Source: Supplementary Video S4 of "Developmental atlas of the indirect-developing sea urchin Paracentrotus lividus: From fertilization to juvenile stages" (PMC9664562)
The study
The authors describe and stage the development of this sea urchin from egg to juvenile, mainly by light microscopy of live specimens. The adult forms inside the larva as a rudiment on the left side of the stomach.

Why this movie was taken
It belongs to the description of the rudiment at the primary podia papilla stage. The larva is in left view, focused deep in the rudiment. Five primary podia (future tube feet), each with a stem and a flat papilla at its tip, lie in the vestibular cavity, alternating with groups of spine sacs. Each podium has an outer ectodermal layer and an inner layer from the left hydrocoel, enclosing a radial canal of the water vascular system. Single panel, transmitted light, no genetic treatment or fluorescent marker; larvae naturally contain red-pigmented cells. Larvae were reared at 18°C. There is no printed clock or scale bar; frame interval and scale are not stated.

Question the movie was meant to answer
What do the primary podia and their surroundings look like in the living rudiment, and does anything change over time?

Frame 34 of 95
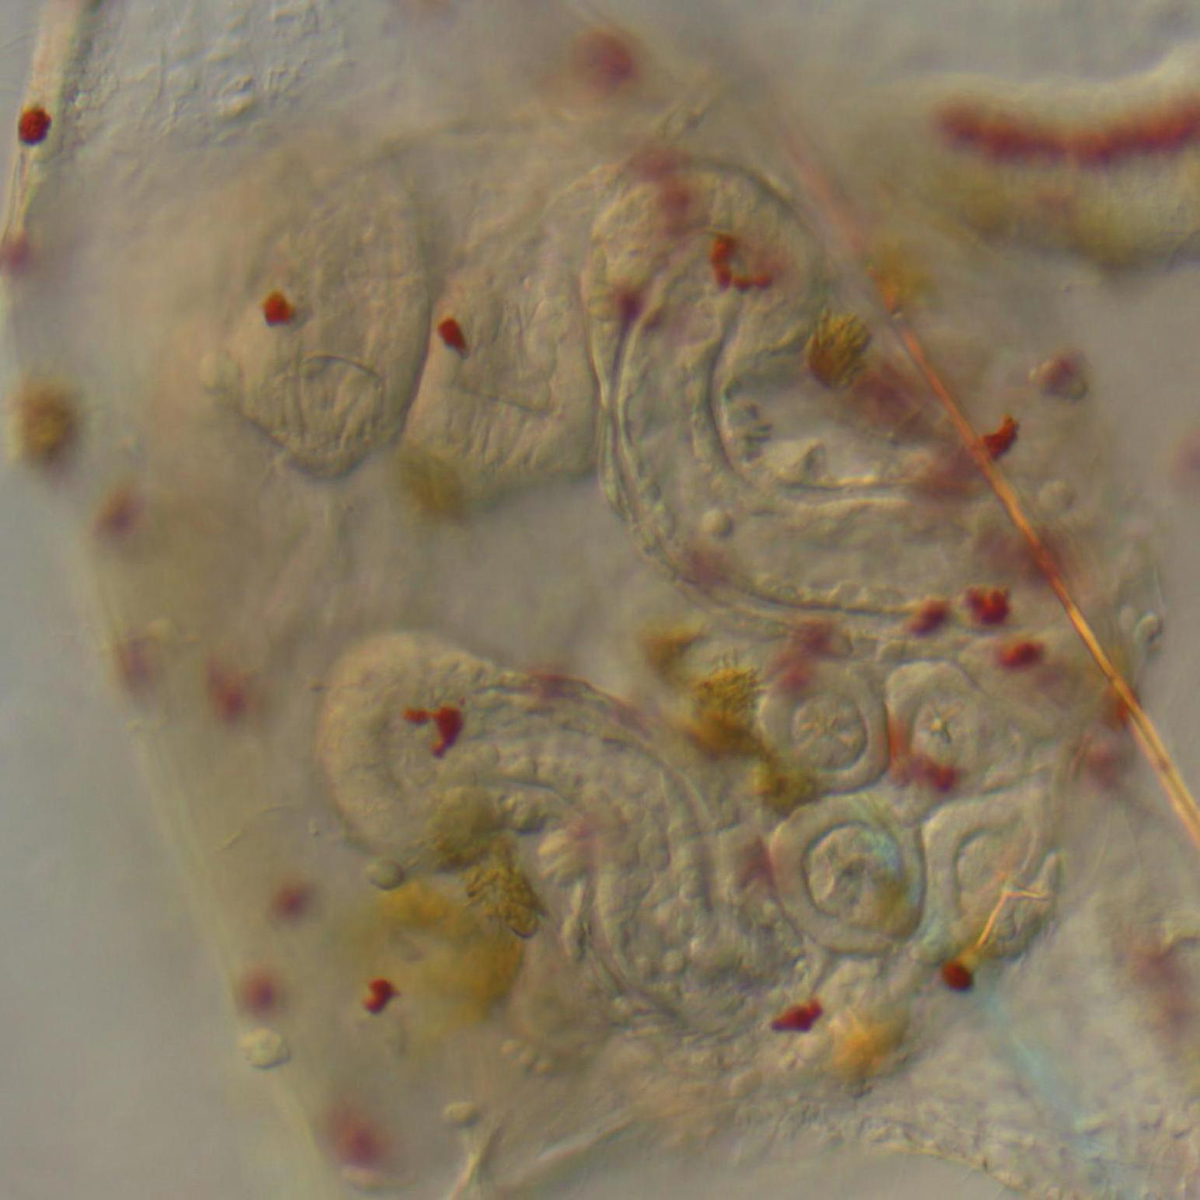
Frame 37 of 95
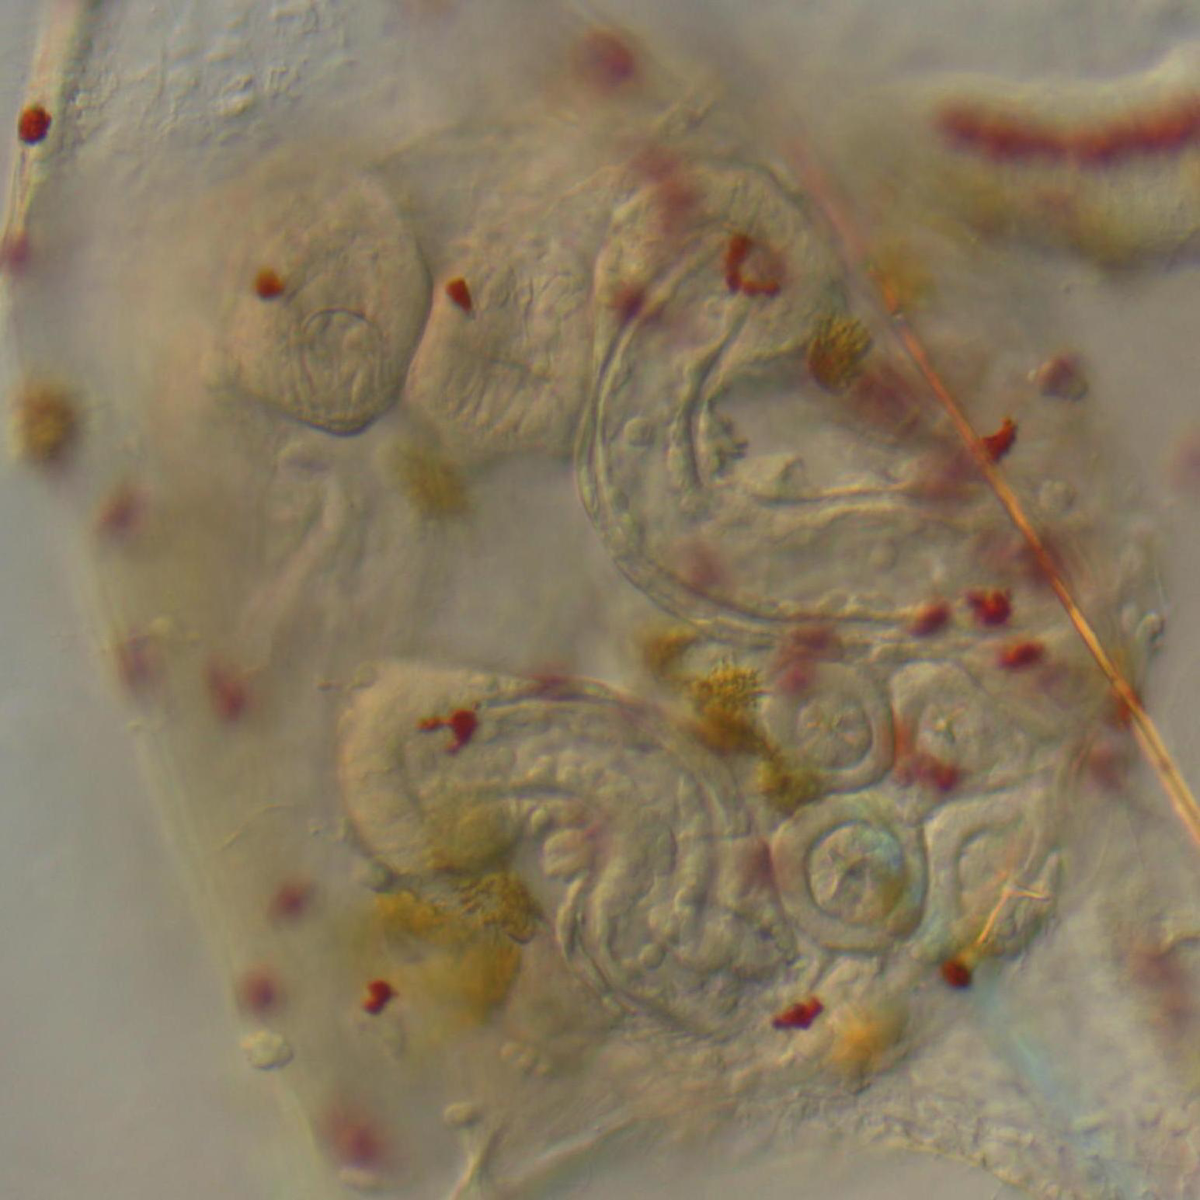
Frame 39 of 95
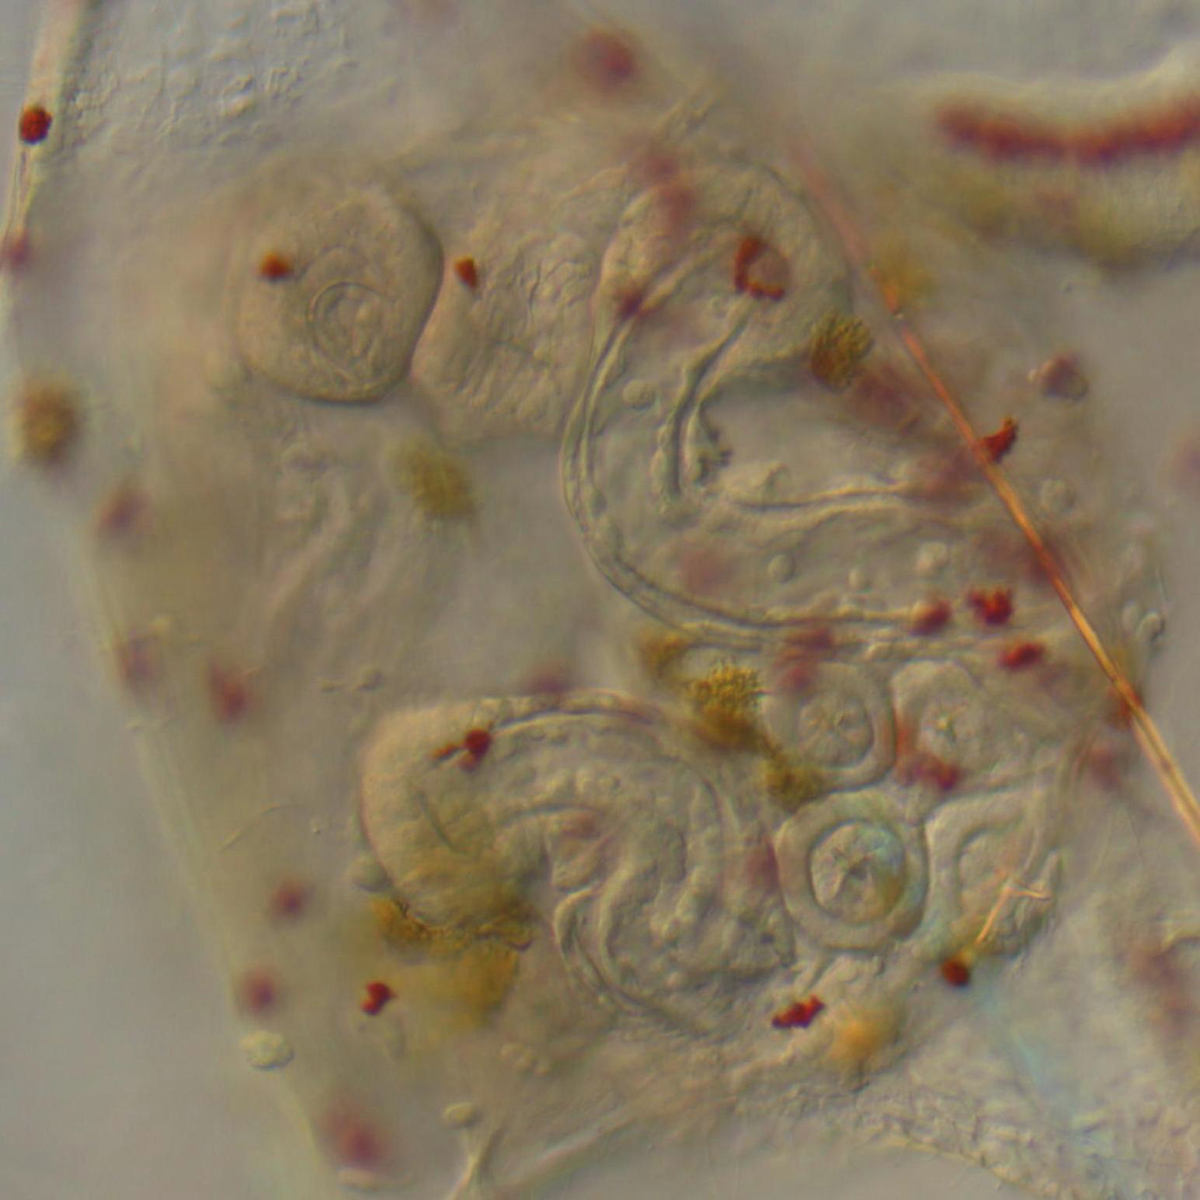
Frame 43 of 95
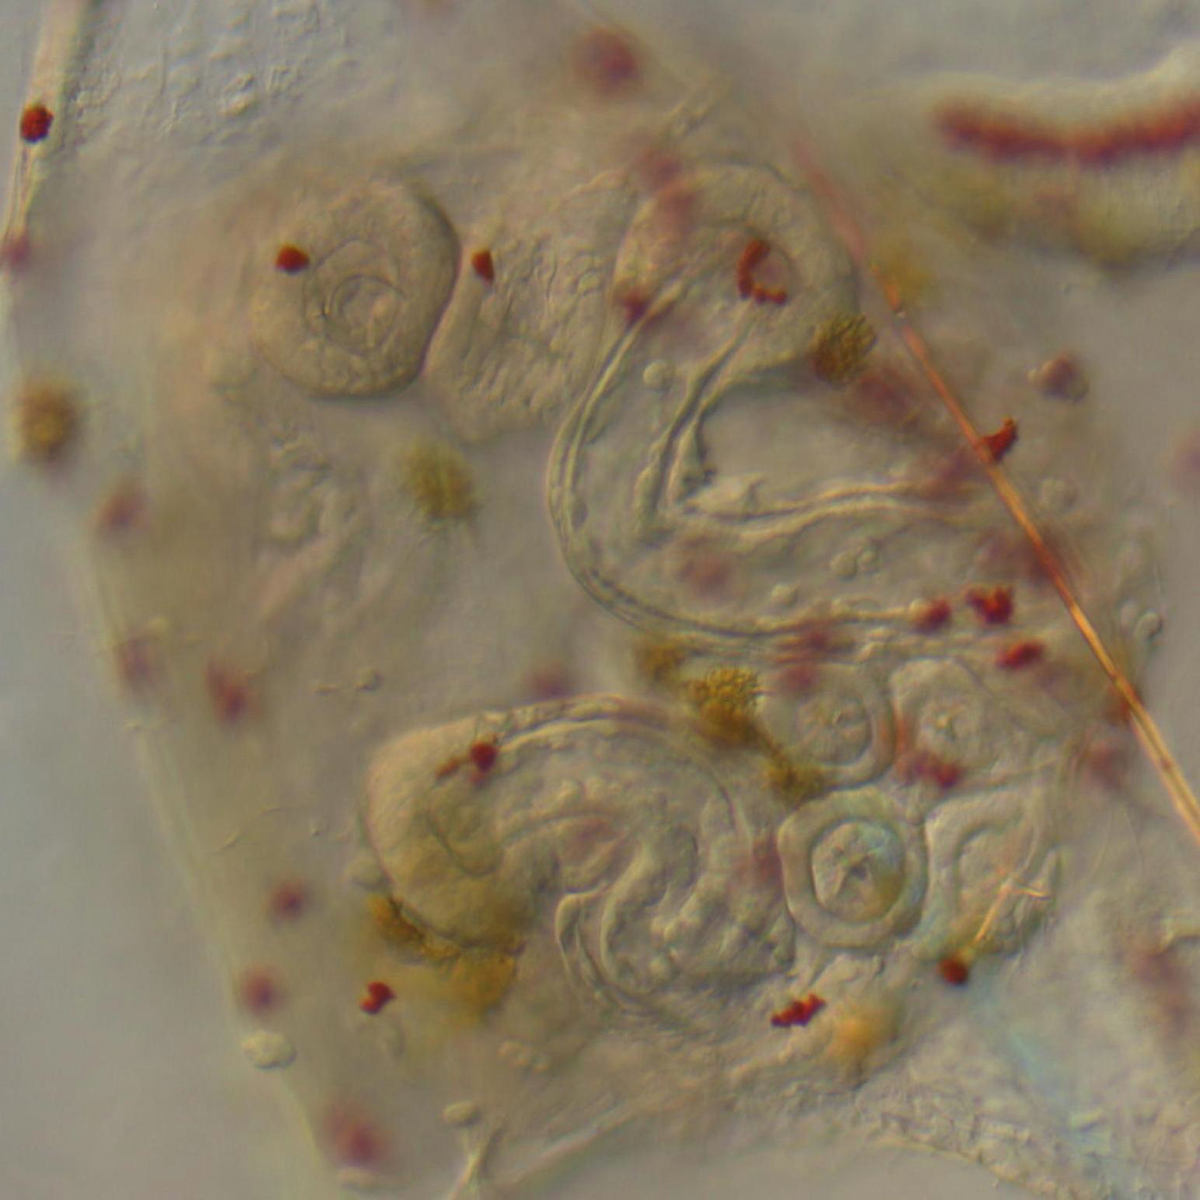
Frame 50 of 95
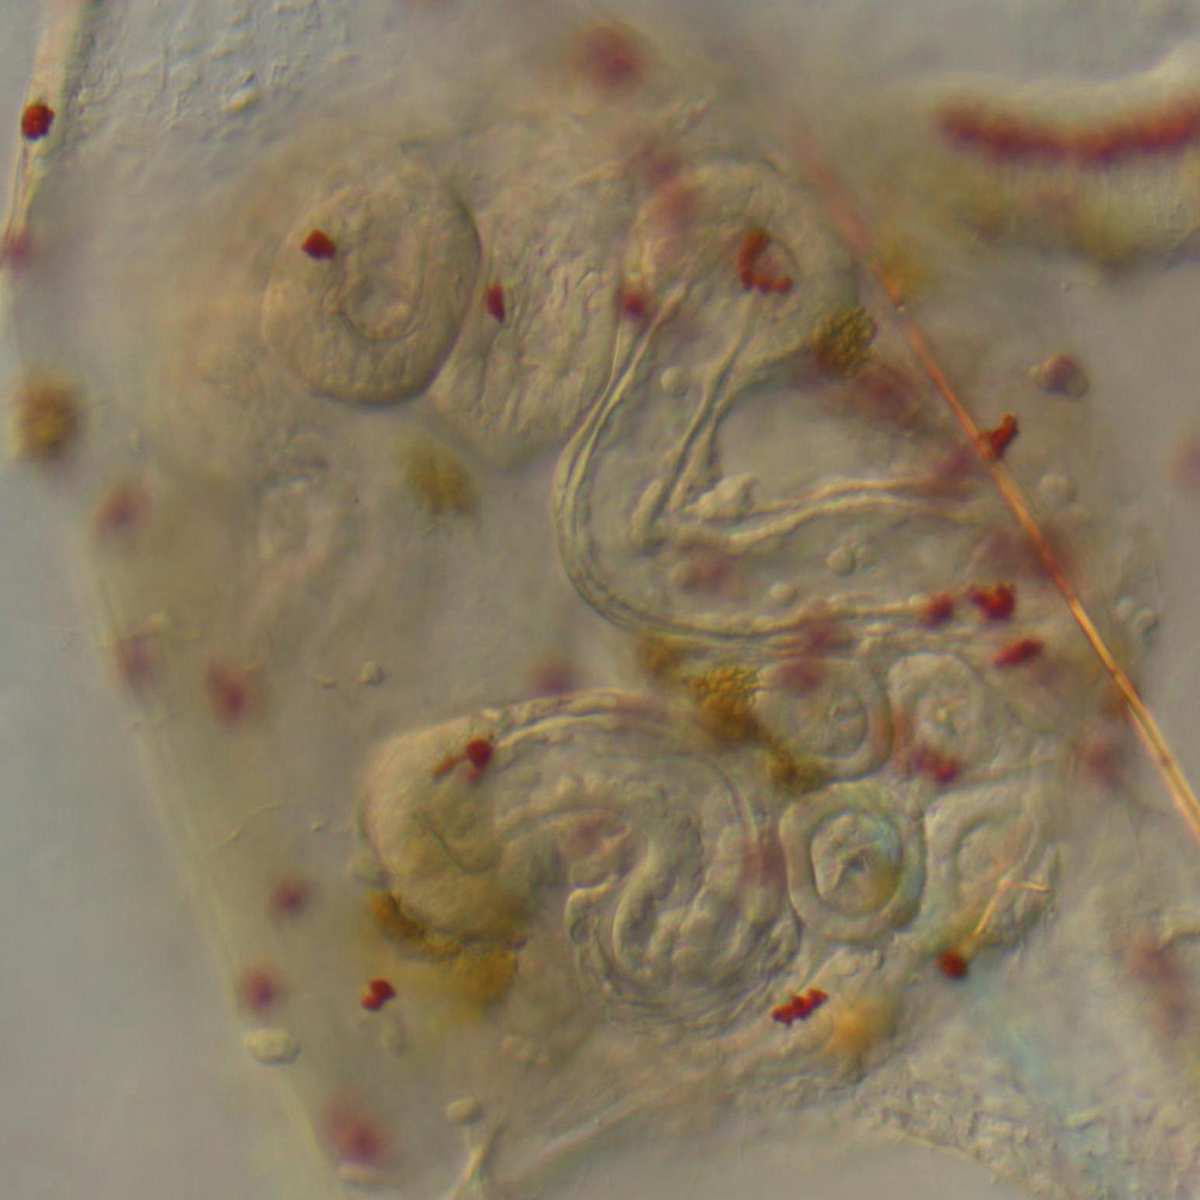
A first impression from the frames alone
Four podia change together in a short burst, with the bent podium lengthening as the others withdraw. Seen: from frame 25 to 35 the outlines change slowly. Between frames 35 and 37 the leftmost podium rounds up toward end-on, its neighbour pulls back, the curled podium's end draws in, and the bent podium's outer curve bows outward. Spine sacs and larval rod barely shift, so this is not a displacement of the specimen. Established: podia share a water vascular system, and muscle can move its fluid. Inference: either a common pressure or nerve signal acts on all the podia, or three podia expel fluid and one takes it up. Earlier and later phases are less coordinated, so coupling may be intermittent. Uneven frame timing could exaggerate the burst but would not explain the opposite directions of change.

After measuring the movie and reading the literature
Future tube feet move together in one burst
In one sea urchin larva, four of the future adult's tube feet moved faster within the same few frames, once in the recording, and as one of them grew about a quarter longer in the image, a floating cell was carried along its canal towards the tip.

The primary podia of a sea urchin rudiment are muscular tubes filled from a common ring canal, so one may ask whether they move independently before metamorphosis. The first reader saw four change together around frames 35-37, one lengthening while three withdrew.

What would settle this is missing: volumes of all five podia in depth, flow in every canal, timestamps, and other larvae. Only one larva and one movie show the podia. The one volume estimate possible, for the bent podium, shows no clear gain (+4%, error about 5%).

The burst itself is real. In frames 34-41 four of four traced podia speed up about 1.7- to 3-fold, while spine sacs, rod region, body edge and epaulette do not. Pigment cells agree clearly for three and weakly for the bent podium. It is not a splice: frame differences ramp smoothly, static sacs stay in focus, and the curled podium peaks one to two frames later. The coincidence beats circularly shifted traces (p about 0.0002), but in boxes chosen after looking. It is one of four bursts; those at 5-11, 49-54 and 75-80 involve only some podia. It is not the fastest episode of every podium: the left is faster in 75-80, and the neighbour as fast in 49-54. Some pairs stay correlated without it, left with neighbour (0.48) and bent tip with curled (0.55).

The best evidence lies inside the bent podium. Its stem lengthens by 28% in projection between frames 33 and 43 and thins slightly. Meanwhile one free cell runs towards the tip, at 40-50 pixels per frame at first and almost stopping by 43; more round cells appear proximally. Distal flow timed to lengthening is therefore seen, in one podium.

'Withdraw' is not supported. The left podium turns until its skeletal disk is face-on, the neighbour shifts out of focus, and the curled podium changes curl and depth. Outflow was followed in none of the three, so 'three expel and one takes up' lacks its donors. Crowding is a serious rival: left, neighbour and bent podium touch, and the bent stem bows into vacated space. It explains the curled podium less well.

The source paper already says that podia move as water is injected and coelomocytes go back and forth, and shows podial muscle. In the parts read it does not compare podia. Related work describes podial muscle and nerves.

My reading: ordinary, described hydraulic motility, with one coincident burst whose cause is untested.

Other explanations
1. Mechanical contact in a crowded vestibule (30% as the main cause). For: left, neighbour and bent podium touch, the bent stem bows into the space the neighbour leaves, and left-neighbour coupling lasts through the movie. Against: the curled podium is separated by a visible gap and peaks 1-2 frames later. Contact with muscle elongation could also draw fluid in, so canal flow does not exclude it. 
2. Common nerve command or whole-larva twitch (8%). For: near-simultaneous onset. Against: lag of the curled podium; body edge and sacs still in this burst. For a twitch in another burst: body edge and sacs do move in frames 5-11. 
3. Chance overlap of independent movers (10%). Against: exploratory shift-test p about 0.0002. For: one event in four bursts, and this is not the fastest episode of the left podium. 
4. Time gap, splice or uneven interval (about 1%). Against: smooth multi-frame ramp, smooth deceleration of the cell, no increase in controls, unequal peak times. Timestamps are absent. 
5. Microscope focus change (about 1%). Sharpness of static sacs changes little, without a step (1.05 to 0.98). Out-of-plane movement of podia is real and limits the length claim.

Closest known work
Nearest, opened: PMC9664562 (source). Same: this very movement and its cause, water injection. Left as new: one coincident burst of the four traced podia, and canal flow timed to the lengthening of one. 
PMC6972954 (opened at keyword passages): primary podia of Hemicentrotus have tropomyosin and a GABA ring that branches into each podium in juveniles; podia and cilia appeared uncoordinated with each other. Differs: no podium-to-podium timing inside a closed rudiment in the passages returned. 
PMC4055376 (opened by keyword): stages of late rudiment structures in S. purpuratus; only a skeleton passage was returned. 
PMC10323246 (not opened, abstract listing): adult tube-foot coordination judged by righting and locomotion. 
Searches on hydrocoel flow and tube-foot hydraulics gave no closer hit; they cover open titles and abstracts only.

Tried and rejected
First landmark coordinates were wrong by the title strip height, so a check is discarded and replaced by a check. First flow run gave no output. Splice, specimen drift and focus step tested and rejected. Template tracking of the canal cell before frame 31, and of a second cell after 39, jumps between cells and was not used. Outflow from the curled podium looked for and not found; round bodies are visible but could not be followed. Video3 viewed for flow: cells shift in the ring canal region, podial shape is out of view; Video2 shows the axocoel only. Movies 1, 5, 6, 7 not opened: other organs or stages by their legends.

